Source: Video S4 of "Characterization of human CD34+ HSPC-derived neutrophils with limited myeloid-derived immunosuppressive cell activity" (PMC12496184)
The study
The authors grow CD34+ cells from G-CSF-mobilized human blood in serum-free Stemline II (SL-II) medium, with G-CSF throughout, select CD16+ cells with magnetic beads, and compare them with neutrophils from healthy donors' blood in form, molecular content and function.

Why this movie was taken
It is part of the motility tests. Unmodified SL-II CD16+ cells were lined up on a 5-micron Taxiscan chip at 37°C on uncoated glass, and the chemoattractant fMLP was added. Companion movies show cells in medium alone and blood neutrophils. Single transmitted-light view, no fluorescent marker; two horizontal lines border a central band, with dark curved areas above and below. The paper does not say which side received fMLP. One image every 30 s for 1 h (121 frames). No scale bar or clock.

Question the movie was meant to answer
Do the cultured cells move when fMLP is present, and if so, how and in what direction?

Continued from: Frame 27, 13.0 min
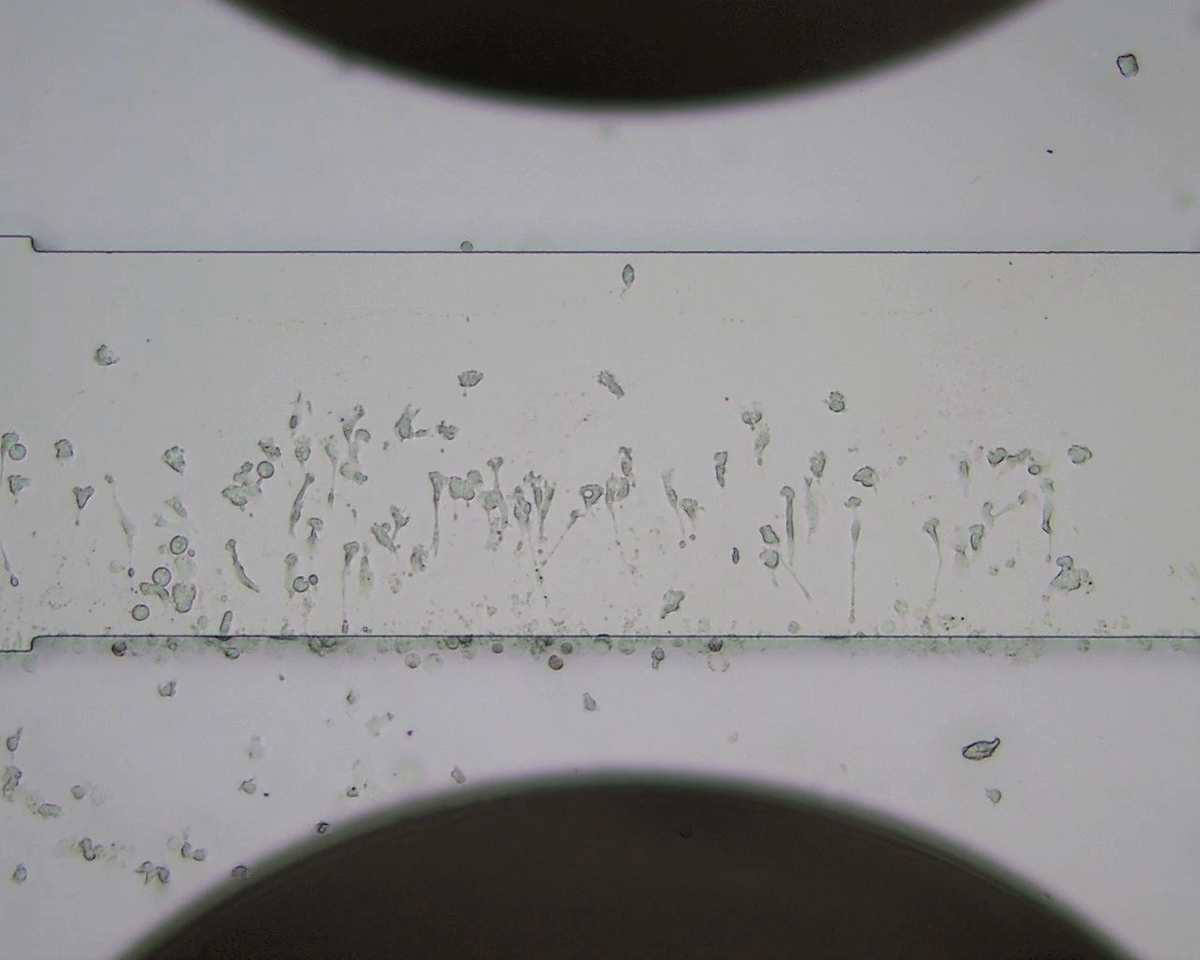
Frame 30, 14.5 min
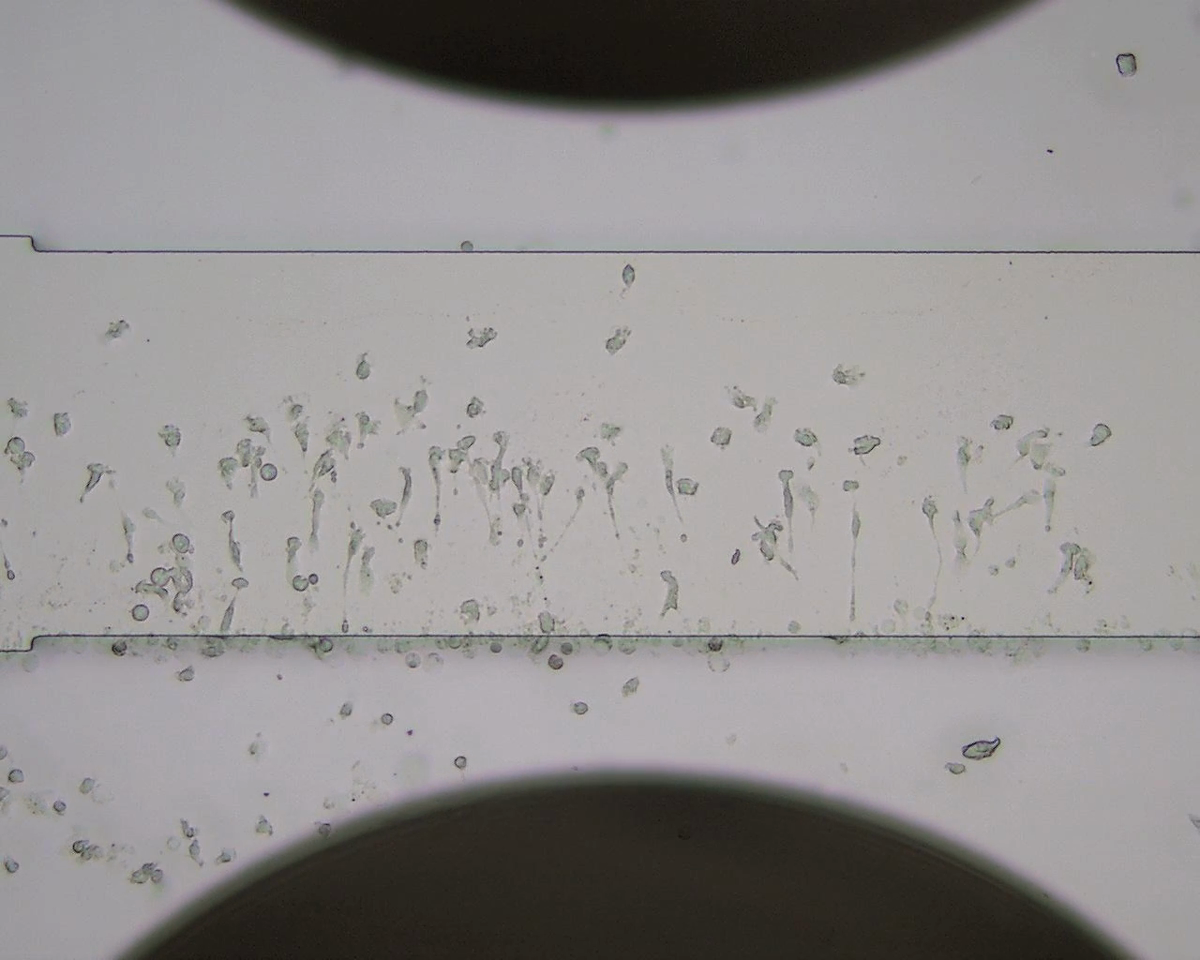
The neutrophils keep a steady inward pace where their rears are free, and some now appear to leave pieces of tail behind. Two central leaders gain roughly two cell widths in 1.5 min, and another cell separates from its cluster as a compact teardrop and pulls ahead. Tethered heads gain a cell width or less while their anchors stay fixed. One oblique tail has become a line of beads, and another crawler leaves a trail of dots. Their rears probably shed membrane instead of releasing every adhesion, as I suggested at 8.5 min.

Two more cells have entered the gap. An earlier entrant stretches from a short rod into a head on a long anchored body, so tails begin at entry.

Outside, several pale, ragged cells round up almost in place between 13.5 and 14 min, probably pausing or losing adhesion, although a focus change could exaggerate this. One cell crawls obliquely toward the gap, but another leaves the border outward, so heading outside remains mixed and chemotaxis is not settled.

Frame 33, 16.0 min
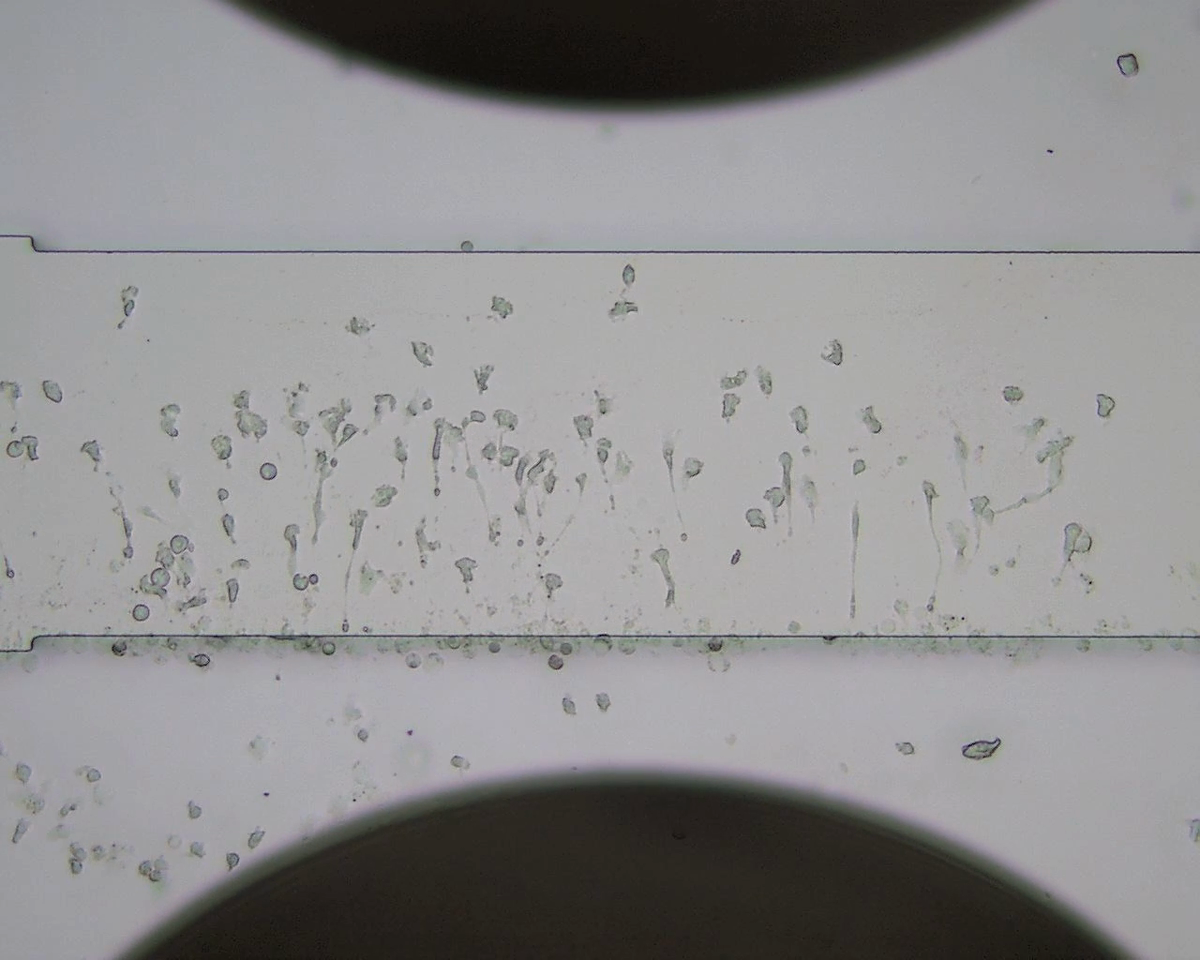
The neutrophils are freeing themselves from their anchors, though not all completely. Two cells that were tangled and trailing a tail draw it in, become compact and move inward, which suggests that RhoA-myosin contraction finally released the rear. Elsewhere, a small head runs ahead of a pale, bulging body that stays stretched to its anchor toward the entry side. A thin thread still joins the two, so the front has outrun the rear without yet shedding it; two joined cells could look the same. Tethering also varies between cells: two recent entrants advance about two cell widths with only short tails, while another stretches from an anchored foot.

Another cell pulls out of a cluster as a teardrop and gains about three widths, and most free leaders gain one and a half to two, so their pace holds. One leader stretches toward the foremost, stationary cell, then broadens sideways, perhaps because contact disrupted its front.

Outside, one cell reaches the border, but others move mainly sideways, so the inward bias still belongs to the gap and random dispersal remains possible.

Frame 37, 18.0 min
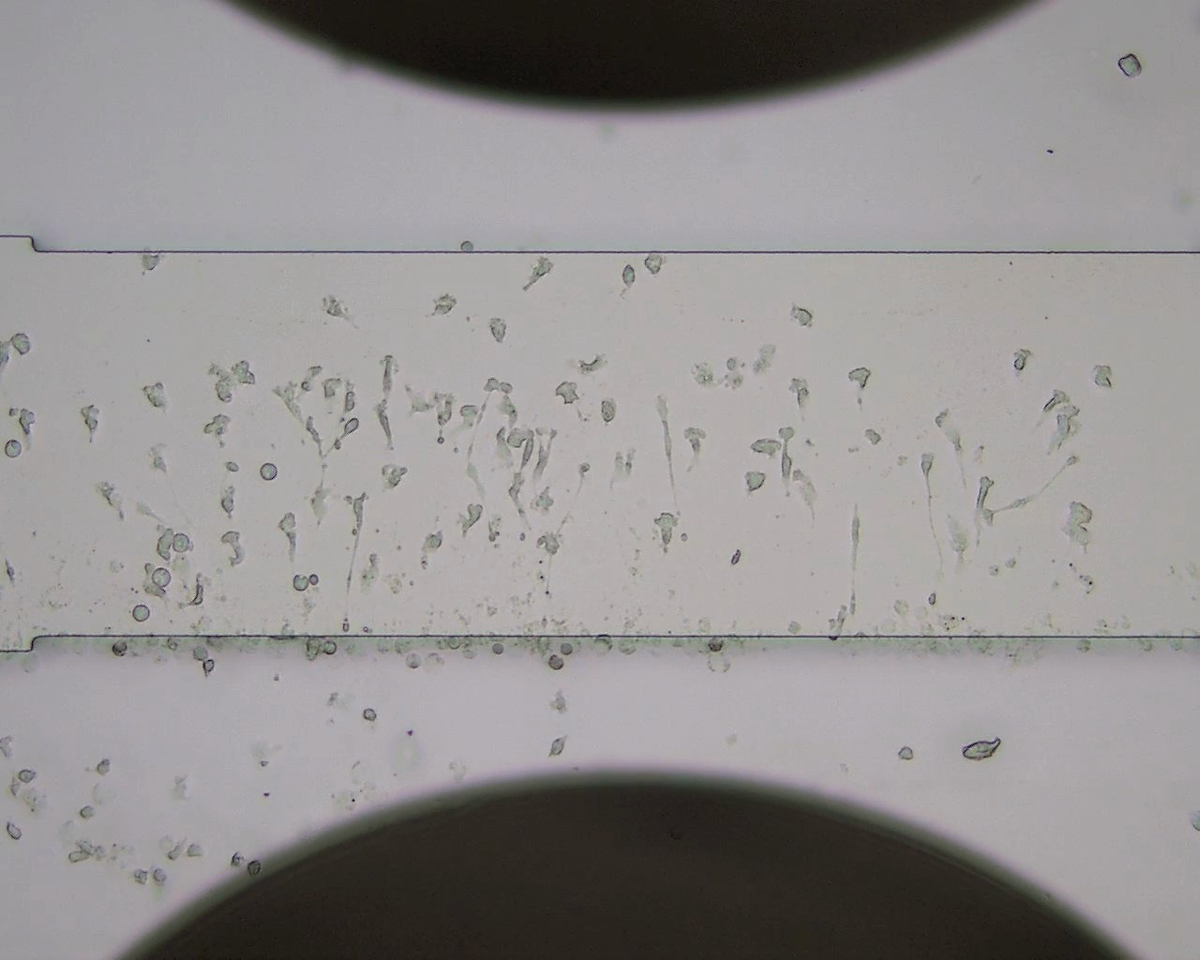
The fastest neutrophils have now crawled almost the whole way across the gap, while slower cells are still freeing their rears. Several free leaders gain two to two and a half cell widths in 2 min, so polarity and pace persist. Two reach the far border, but no crossing is visible. The leader that had broadened against the stationary foremost cell stretches, slides around it and reaches that border, so contact only briefly deflected its front. Leaders also veer sideways both ways, so steering is loose, and three neighbours become pale and ragged with little advance.

Near the entry edge, a rod-like cell draws in its rear and becomes compact, probably by myosin contraction and adhesion release. The small head noted at 16 min moves farther off while its pale body stays in place; the thread between them thins and beads but does not visibly part. The front is therefore still pulling against an unreleased rear, or against a second cell.

Outside, one cell crawls steadily away from the gap while its neighbour stalls. Within the gap nearly all moving cells have so far headed inward and almost none back, which favours chemotaxis over dispersal without proving it.

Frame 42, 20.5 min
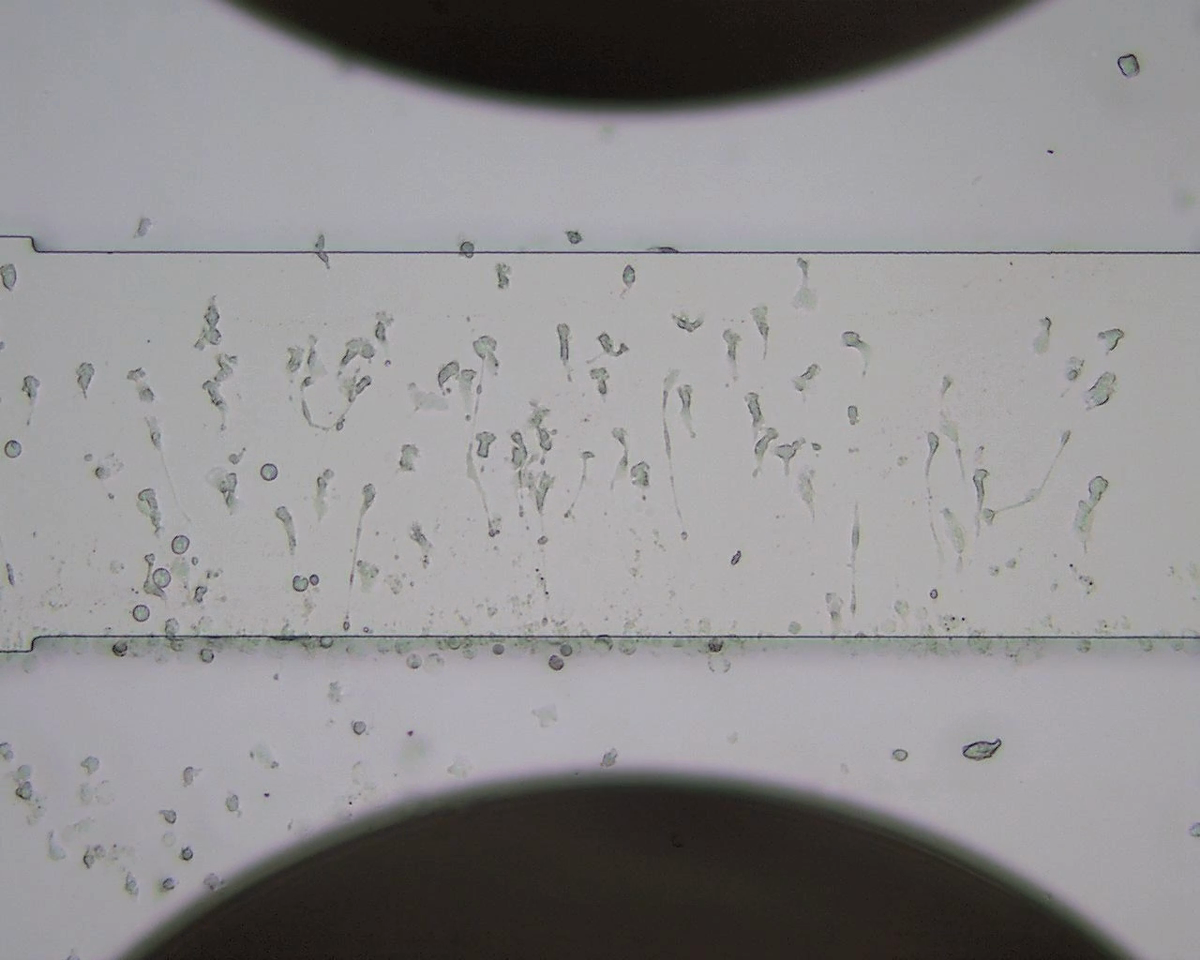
The leading neutrophils are now leaving the gap on the far side. One cell crosses by about 19 min and another by 20 min, while a third stretches into a rod that straddles the border. Those across then advance little. Perhaps fMLP is nearly uniform there, or they lose traction as the ceiling lifts; another cell just flattens along the edge. The foremost cell stays put throughout.

The pale, ragged neighbours from 18 min regain compact fronts and move inward, so that stall was a temporary loss of polarity, not damage. Nearer the far border, a leader flattens into a pale sheet, then rebuilds a compact head that pulls toward the border, probably as actin re-concentrates at one front.

Long-tailed cells still gain little from fixed anchors, and two crawlers remain linked by a U-shaped strand. Few new cells enter, so recruitment may be slowing. Outside, one cell crawls sideways. Crossing strengthens the case for persistent inward travel but does not separate chemotaxis from dispersal.

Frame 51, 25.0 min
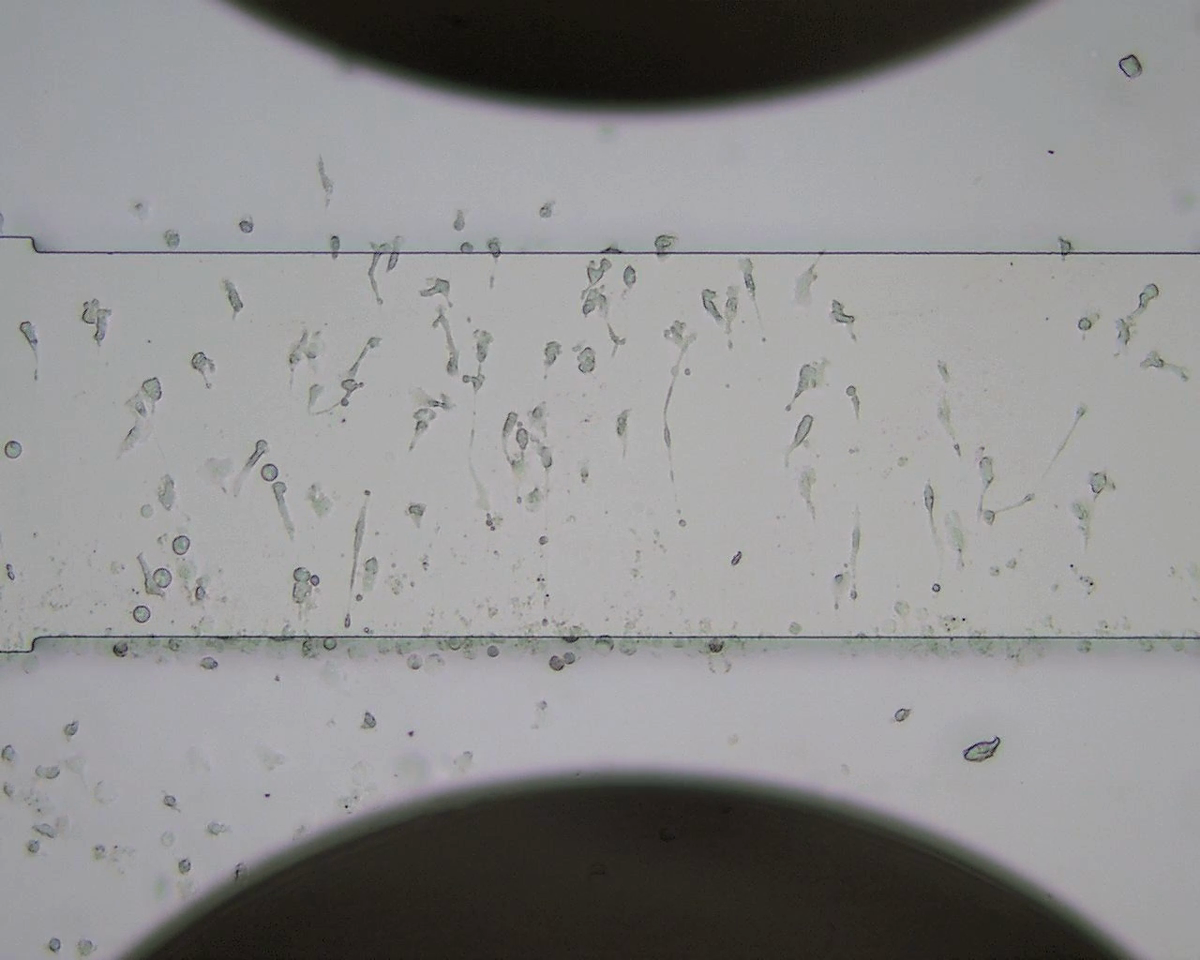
The free neutrophils hold their polarity long enough to clear the gap, while tethered ones lose ground. More cells now lie on or beyond the far border, and one covers about six cell widths in 4.5 min, crossing near 23.5 min, close to the early leaders' pace. Beyond the border behaviour now splits: one cell continues straight for four to five widths after a brief rounded pause, while another goes on, then turns back by over a cell width after 23 min. Steering is therefore looser there, perhaps because the gradient flattens outside the gap.

Two heads with tails anchored near the entry edge slide back or shrink while their bodies gather lower along the tail. Their fronts probably lost adhesion or actin drive, letting cortical tension and myosin pull cytoplasm rearward. Another anchored cell still stretches inward.

The entry side is emptying with few replacements, though one isolated cell outside crawls toward the gap. Smooth round cells remain in place. Inside the gap most moves are still inward, which fits chemotaxis, but fewer cells are moving and the turn-back keeps random motility in play.

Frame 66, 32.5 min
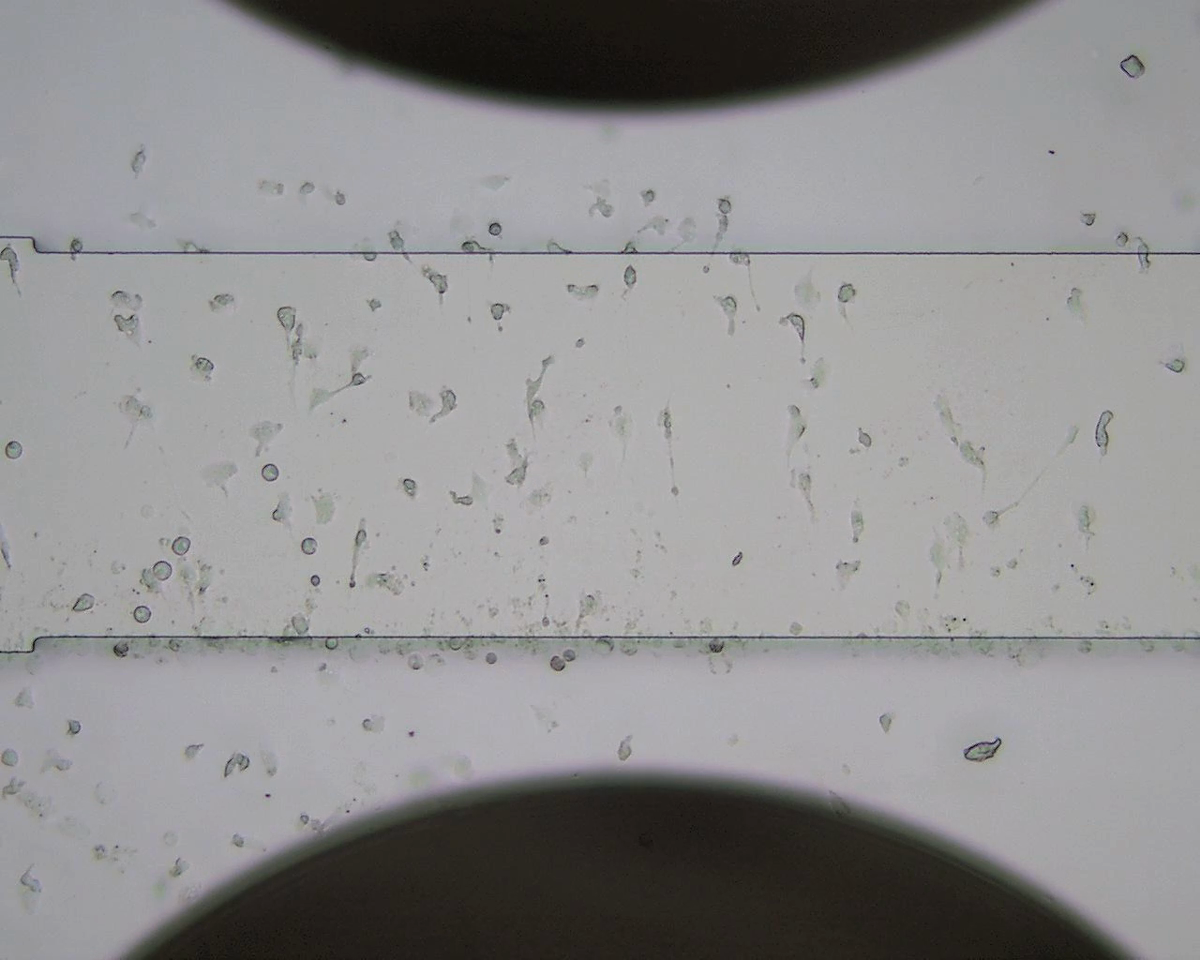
The neutrophil population has lost its common inward advance: free crawlers have mostly cleared the gap, leaving slower, anchored and pale, spread cells behind. Few cells in the gap now make real steps, and those steps go back as well as inward, partly because tethered heads slide toward their anchors. Departure of the most responsive cells, a fading gradient or desensitized receptors could each explain this. Over a dozen cells now lie beyond or along the far border, most staying within several cell widths of it. That fits loss of a directional cue there, though weaker traction could also hold them.

Anchored cells meet different fates. One long cell parts by 27.5 min: its head leaves as a teardrop, while a nucleus-sized bulge stays on the tail, so this may be two joined cells rather than fragmentation. That remnant and another rod then shorten as their anchors creep inward, so these adhesions are slipping slowly, probably under myosin tension. Another head keeps sliding back, ending as a pale body near its anchor.

A late entrant stretches inward, then falls back toward the entry edge. A round cell shifts beside a crawler, then stops once the crawler leaves, again favouring pushing over flow.

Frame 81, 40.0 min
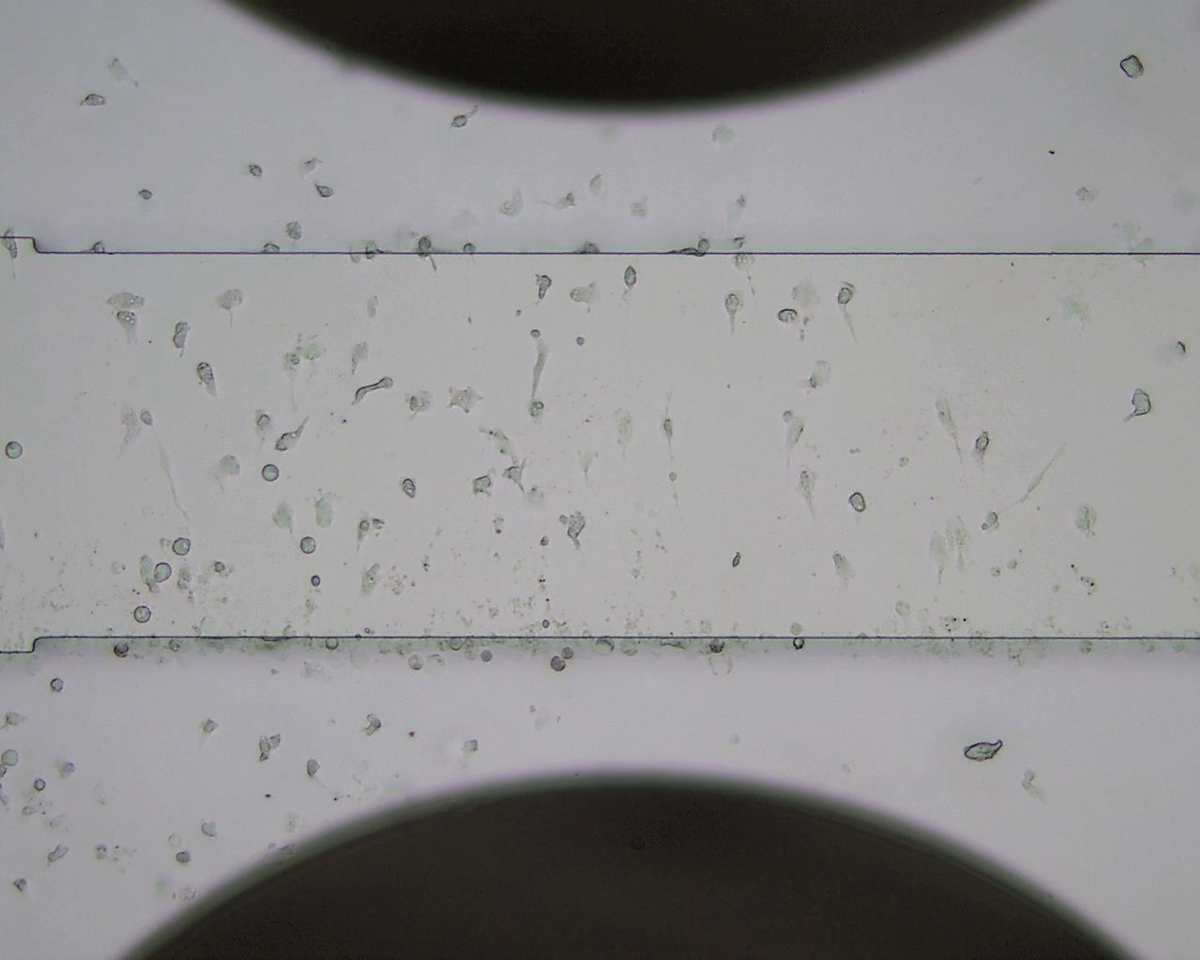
The neutrophils still launch individual fast runs, even as the rest of the population slows. One late starter near the entry edge crosses roughly two-thirds of the gap in 7.5 min, faster than most early leaders, so a cell without a tether can still couple its front and rear fully at this time. A ragged cell there also pulls a few cell widths inward, and another free cell crosses the far border by about 36 min. These are exceptions: most cells in the gap hardly change place, and the steps that do occur point inward, sideways and back.

Elsewhere, rears come free without much travel. One rod draws in its foot and shortens, and a hooked cell rounds up, probably because contraction outlasts frontal actin drive. Another cell or joined pair keeps its lower body fixed as a process stretches inward.

Beyond the gap, cells spread outward, return or flatten along the border. Inside, one large crawler swings sideways. Weaker guidance would explain this; receptor desensitization or gradient decay is possible, though the late straight run argues against complete loss of a cue.

